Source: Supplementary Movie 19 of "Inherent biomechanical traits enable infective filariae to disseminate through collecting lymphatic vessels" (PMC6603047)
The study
The authors put fluorescently labelled infective larvae of the rodent filaria Litomosoides sigmodontis, or non-parasitic nematodes isolated from soil, into mouse skin and film their behaviour in the living tissue.

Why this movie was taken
It belongs to the soil nematode experiments. 30-50 live nematodes stained with TRITC (shown red) were injected into the dorsal skin at the tip of the ear of an anaesthetised mouse (female BALB/c for this type of experiment) and filmed through intact skin with a fluorescence stereomicroscope. The skin was not opened or immunostained for filming, so green is not an antibody label; it is probably tissue background, but the paper does not say. Single panel. Clock time is at top left and elapsed time at top right, from 0 to 18 min 56 s; 75 frames, about 15 s apart on average. Scale bar 250 µm. Movies 18 and 19 are cited together; how they differ is not stated.

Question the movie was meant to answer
What do soil nematodes do after injection into mouse ear skin, and if they move, how fast and in what pattern over time?

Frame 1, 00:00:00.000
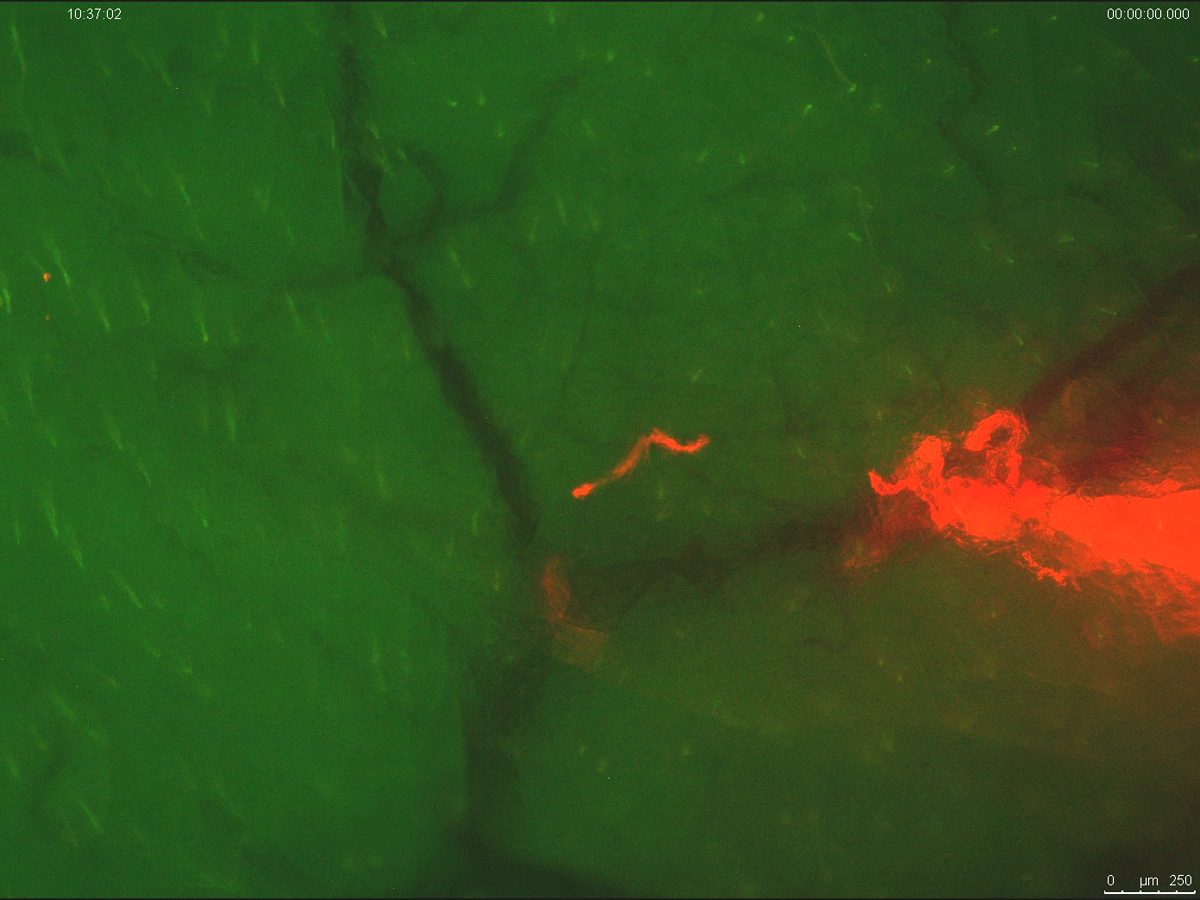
The system is living mouse ear skin holding a deposit of soil nematodes. The ear is thin: a dermis of collagen and matrix carries vessels and hair follicles. Blood probably makes the vessels stand out as dark branches, because haemoglobin absorbs light, and the short bright streaks are probably autofluorescent hairs or follicles. A nematode moves by contracting its dorsal and ventral body-wall muscles alternately against a pressurised body cavity and elastic cuticle. The resulting bends give thrust only if the surroundings resist them. In soil that resistance comes from water films and particles; here the worm must push through a dense, warm fibre mesh it is not adapted to invade. The experiment asks whether general nematode locomotion is enough to travel in skin, or whether the worms stay where they were put.

At the start, most TRITC signal lies in a dense mass at the injection site, probably crowded worms plus leaked dye, with worm-like loops at its edge. One worm, roughly 0.45 mm long, lies alone a similar distance beyond that edge, near a vessel fork. Its body holds shallow bends, consistent with undulation, though a single frame cannot show movement. It very probably crawled here: the companion film of the same ear (Movie 18), which ended about 6.5 min earlier, shows a worm undulating from beside the deposit almost to this spot. The faint, blurred TRITC band at the fork is probably a second worm lying deeper, because in that film another worm crawled toward the fork and lost its sharp outline there.

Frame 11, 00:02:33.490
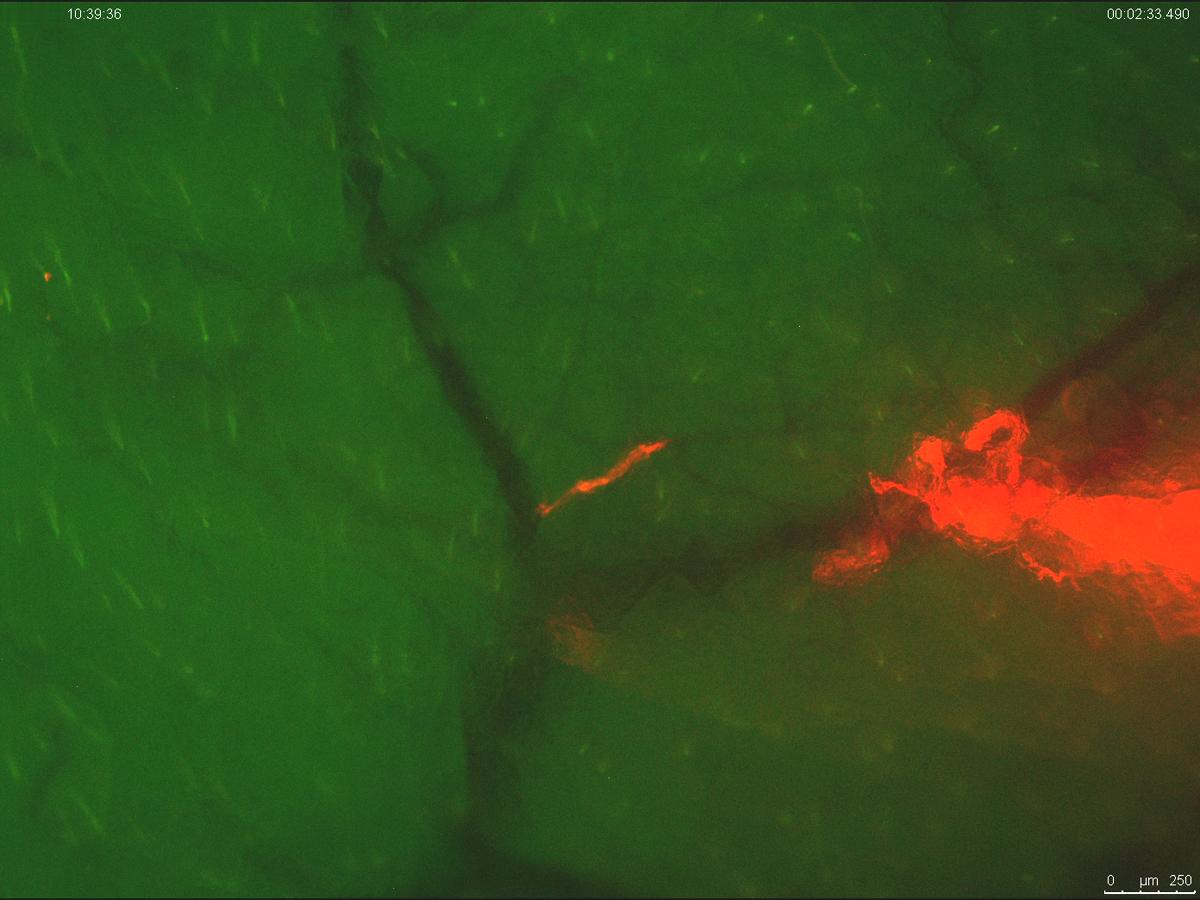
The lone worm is crawling through the dermis under its own power. Its body alternates between deeper bends and an almost straight posture, as expected if dorsal and ventral muscles contract in turn. Both ends shift together by about 110 µm toward the vessel fork, away from the deposit, so the tissue or a fluid space within it gives enough grip for net thrust. Fluid drift is unlikely, because nearby vessels and follicles stay put while the worm changes shape. Yet it covers only about a quarter of a body length in 2.5 min, roughly 0.7 µm/s, so much of the bending probably slips or is blocked by fibres.

The blurred band at the fork, probably the second, deeper worm, draws its upper part away within about 2.5 min while its lower part stays and flickers in brightness; dye alone would more likely fade evenly, so this worm is probably still active and sinking or shifting along the fork.

The main deposit and its loops hold their shape, showing no general dispersal. Beside it, a diffuse TRITC patch brightens and extends within about 30 s, late in the interval. That is sudden for diffusing dye and favours another deep worm moving into view, though a small gush of dye is possible.

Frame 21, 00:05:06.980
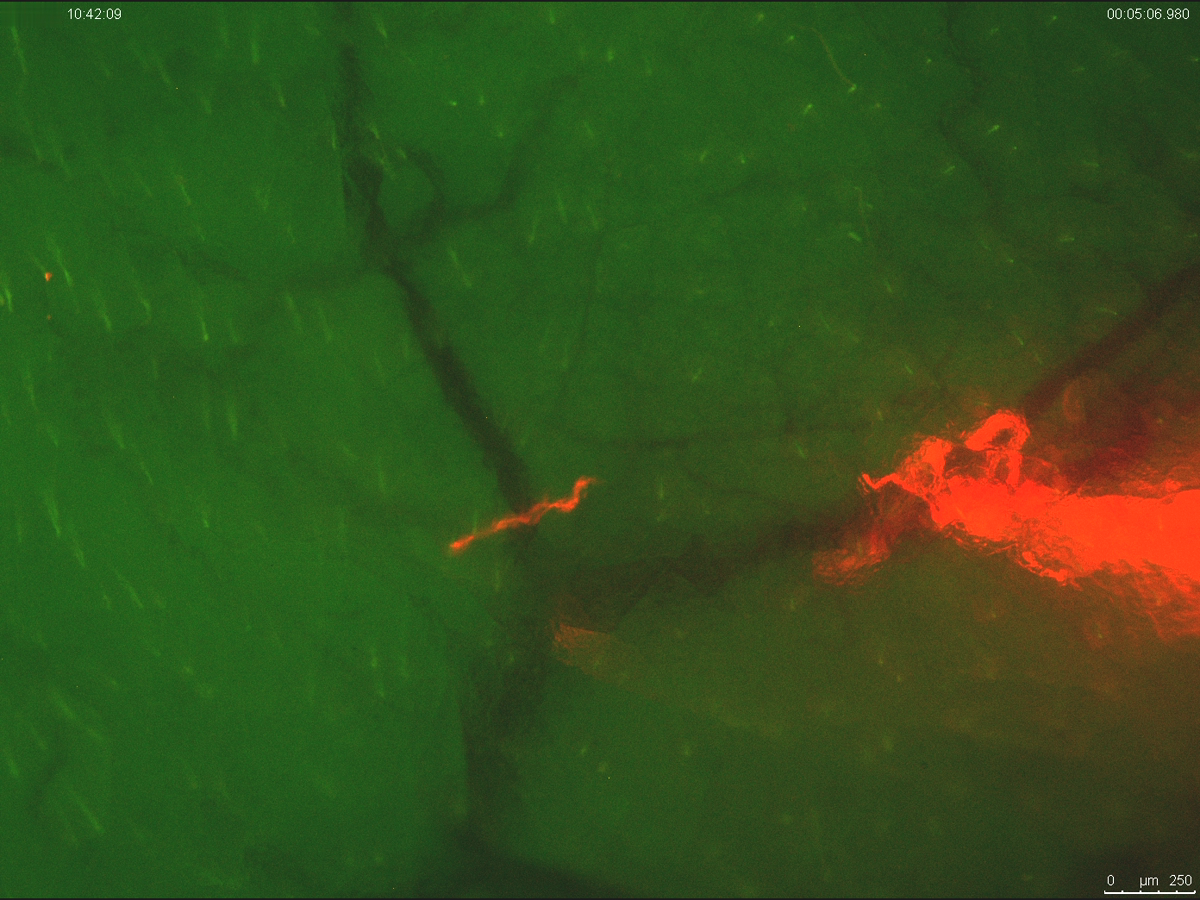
The lone worm crosses the vessel by undulating, and its progress comes in uneven phases. For about the first 45 s its leading end barely advances beside the vessel while its body bends more deeply, so muscle work yields little thrust, perhaps because stiff tissue around the vessel resists it or the worm is probing for a path. It then moves steadily across, and its last 45 s are fastest, at about 3 µm/s. In total it gains roughly 240 µm, about twice the previous interval. It keeps the same heading and does not turn along the vessel, and its TRITC stays bright over the dark blood, so it is probably passing superficially rather than entering the vessel.

At the deposit's edge, a thin worm-like projection changes its bends and reaches out slightly without leaving, suggesting a live worm that is still trapped. The diffuse patch beside it holds position and dims somewhat, giving no sign of continued spread.

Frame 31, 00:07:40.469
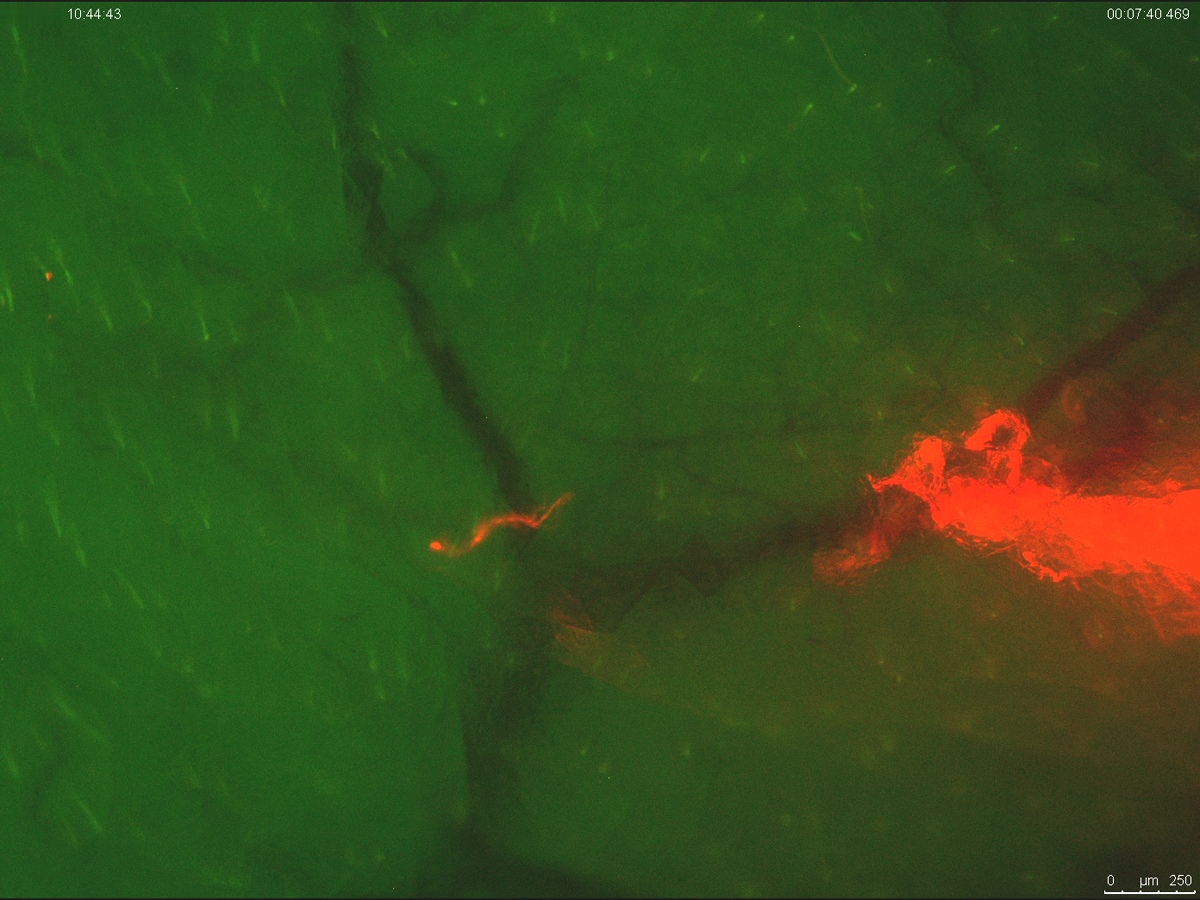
The lone worm nearly stalls while still lying across the vessel, so its earlier burst of speed was not sustained and the crossing is not yet complete. For roughly the first 75 s its leading end shifts back and forth without net gain, and its body stays fairly straight with shallow bends. It then creeps forward and ends in deeper bends. Both ends have moved only about 55-75 µm along the old heading, roughly 0.4 µm/s, a quarter of the previous average. It is clearly alive, so poor thrust is more likely than paralysis: dense matrix beyond the vessel may block the front, or muscle output may be falling in warm tissue. A pause to probe is also possible; the movie cannot separate these.

At the deposit's edge, the worm-like projection rebends and shortens by about 30 µm, drawing back rather than escaping. This supports a live but trapped worm. The bulk of the deposit stays put.

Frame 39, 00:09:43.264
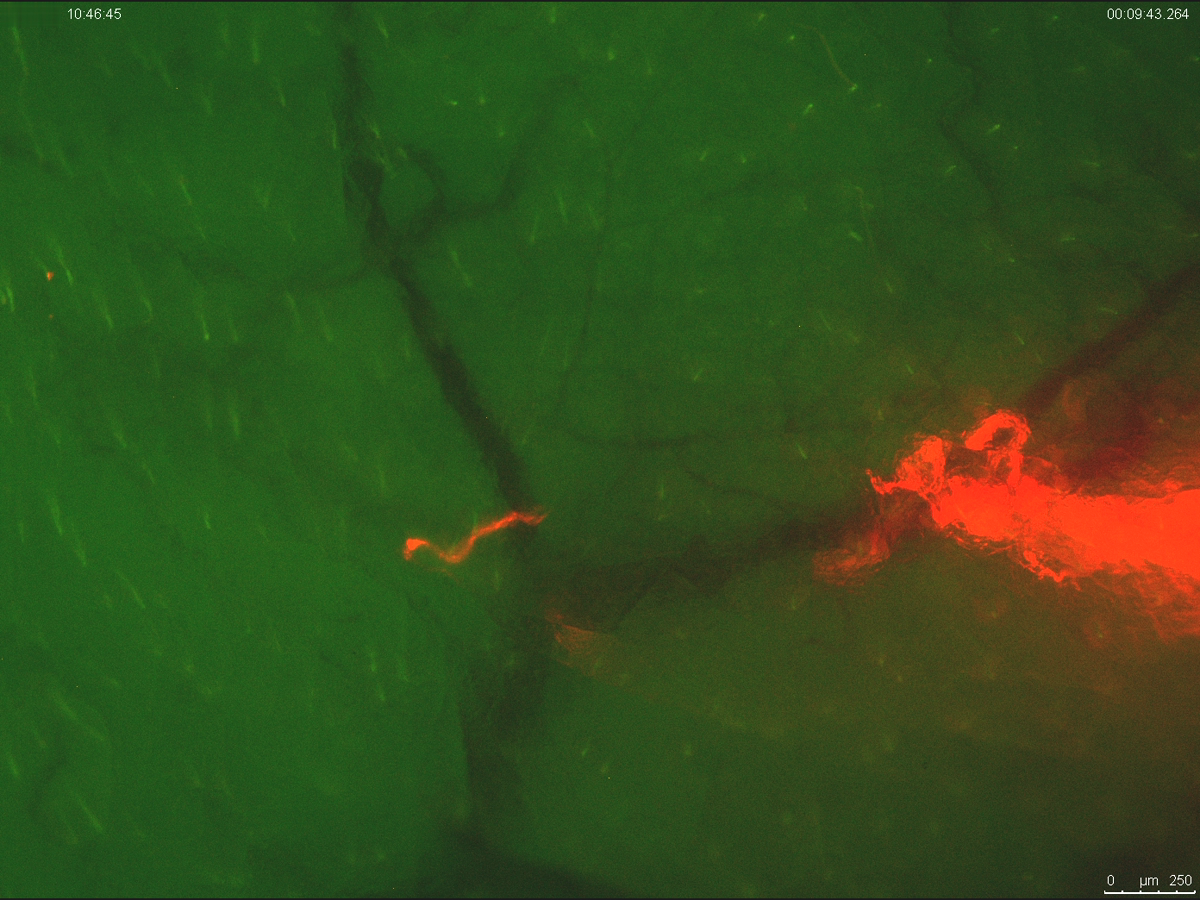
The lone worm stalls again and then breaks forward, so the earlier stop was not a steady loss of muscle power. For about 75 s its leading end stays near the same spot beyond the vessel, its tip hooking and straightening, while its rear draws up by about 50 µm. Thrust is therefore being made but meets resistance at the front. The body looks nearly straight but spans less than its usual length, so it is probably bending in depth too, out of view.

Over the next 45 s the worm forms deeper bends and its front advances about 65 µm, fastest in the first 15 s at 2-3 µm/s and then slower. Probing until the tip finds a gap between fibres fits this sequence, though the fibres cannot be seen. Its net speed is 0.6-0.8 µm/s on the same heading, and only its rear still lies over the vessel.

The projection at the deposit's edge keeps rebending and remains attached; the deposit does not disperse.

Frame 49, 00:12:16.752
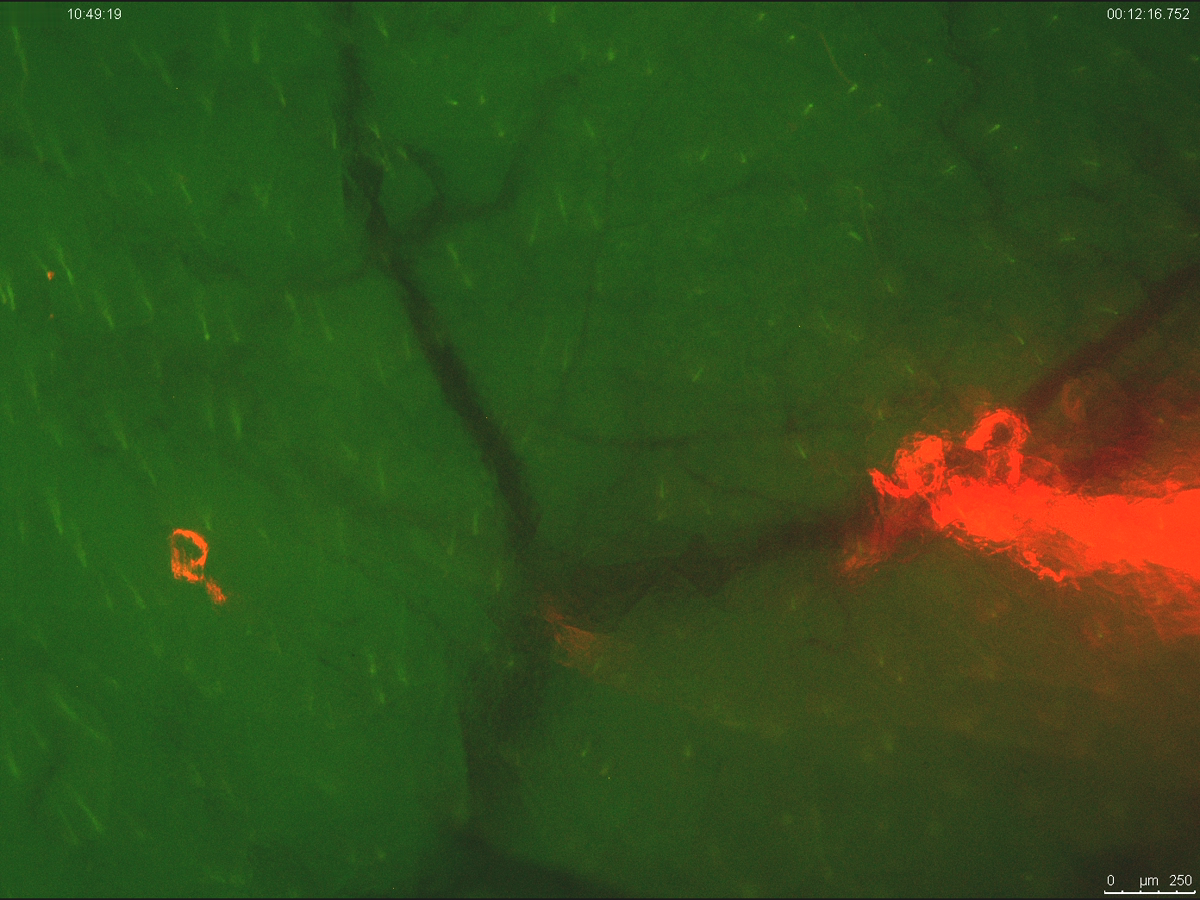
The lone worm breaks free of the region around the vessel and travels far faster than before, then backs up and coils. Over the first 107 s its leading end gains about 1 mm, averaging roughly 10 µm/s, more than ten times its previous pace, with a peak near 18 µm/s. The rear follows through deep, changing bends, so this is undulation with good grip. Strength had clearly not failed in warm tissue. The worm has probably entered looser matrix or a fluid-filled gap. A lymphatic vessel is also possible, since some soil nematodes injected into skin enter lymphatics (PMC6978462), but lymphatics are not marked here, so entry cannot be seen.

The worm then reverses about as fast as it came: the front withdraws roughly 250 µm within 15 s while the rear hooks sharply, and 30 s later the body is looped. In *C. elegans*, a long reversal followed by a deep omega turn reorients the worm (PMC6062986); this may be similar, perhaps after meeting an obstacle. The loop, roughly 0.1 mm across, needs more room than a tight channel round the body would give.

The deposit stays put, but the diffuse patch beside it draws in late, favouring a deeper worm over simple dye spread. The blurred worm at the fork, which had flickered until about 10 min, now hardly changes.

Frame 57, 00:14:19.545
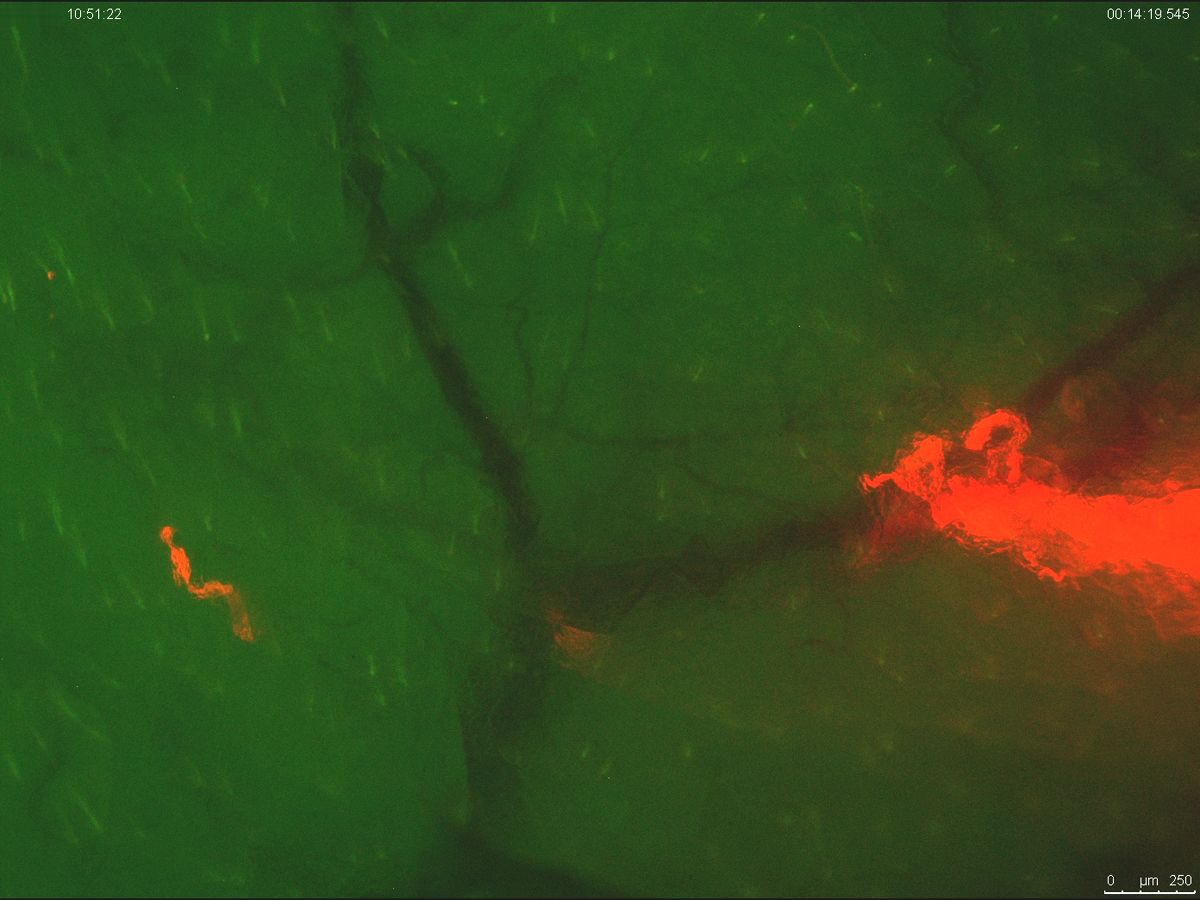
The lone worm now unwinds its coil and heads partly back toward the injection side, which supports reading the earlier reversal as a reorientation. Its free end gains about 130 µm, mostly in the first minute, then slows. The loop's far side stays nearly in place while the loop shrinks to a hook and then opens, so the body seems to slide through its own curve, with surrounding tissue probably resisting sideways slip. The body curves in the same sense as it did when the coil first formed if the formerly leading end is the one now advancing, so this is probably a forward turn in which the head passed the tail, as in the *C. elegans* omega turn; at 15 s per frame, continued backing is not excluded. The advancing end blurs, perhaps by going deeper. In the last 15 s sharp new bends form, showing strong muscle activity despite a mean speed near 1 µm/s.

A fine, winding vessel branch beside the large vessel darkens within about 45 s, from 13:18 to 14:04, while neighbouring vessels and hairs keep their contrast. A change of focus would alter these too, so red cells are probably filling a branch that was poorly perfused; it lies far from the worm, and nothing links the two. The deposit's trapped projection extends about 25 µm but does not leave.

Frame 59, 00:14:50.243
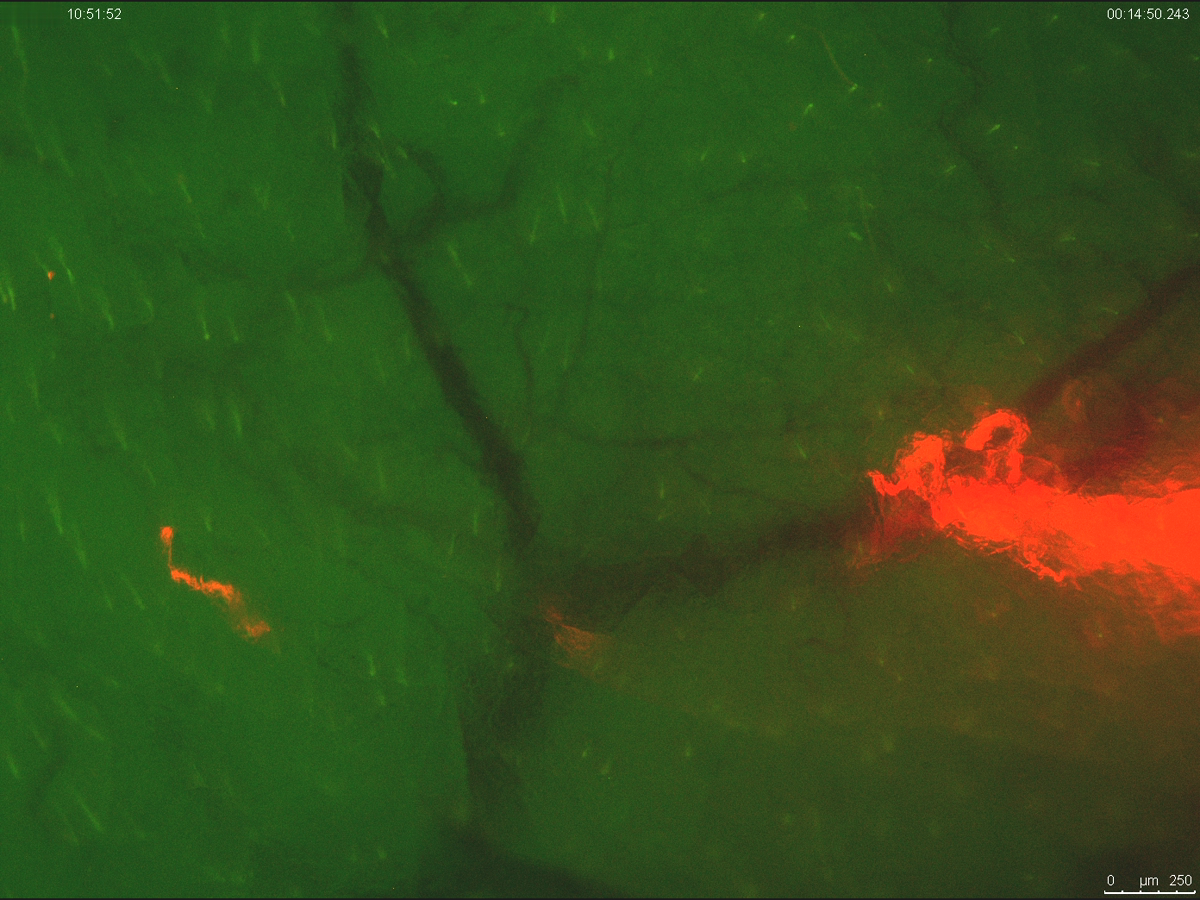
The lone worm now extends while one end stays anchored, so its muscle work changes its posture more than its location. The end farther from the vessel fork hardly moves over about 30 s. The other end swings and pushes on by roughly 50 µm, still partly back toward the injection side, and stays blurred, so it is probably pressing into deeper tissue. Most of this gain comes from unbending: the kinks of the previous frame flatten, and the one near the anchored end shifts toward that end. A bend travelling away from the advancing end fits an undulatory wave driving the worm that way. The anchored part also thins to a straight strand; a tapered tail trailing behind would explain this, but so could tilting in depth.

The deposit's trapped projection hooks and draws back about 20 µm, undoing its recent extension. The fine vessel branch that recently darkened beside the large vessel stays just as dark, so its filling was not a brief flicker.

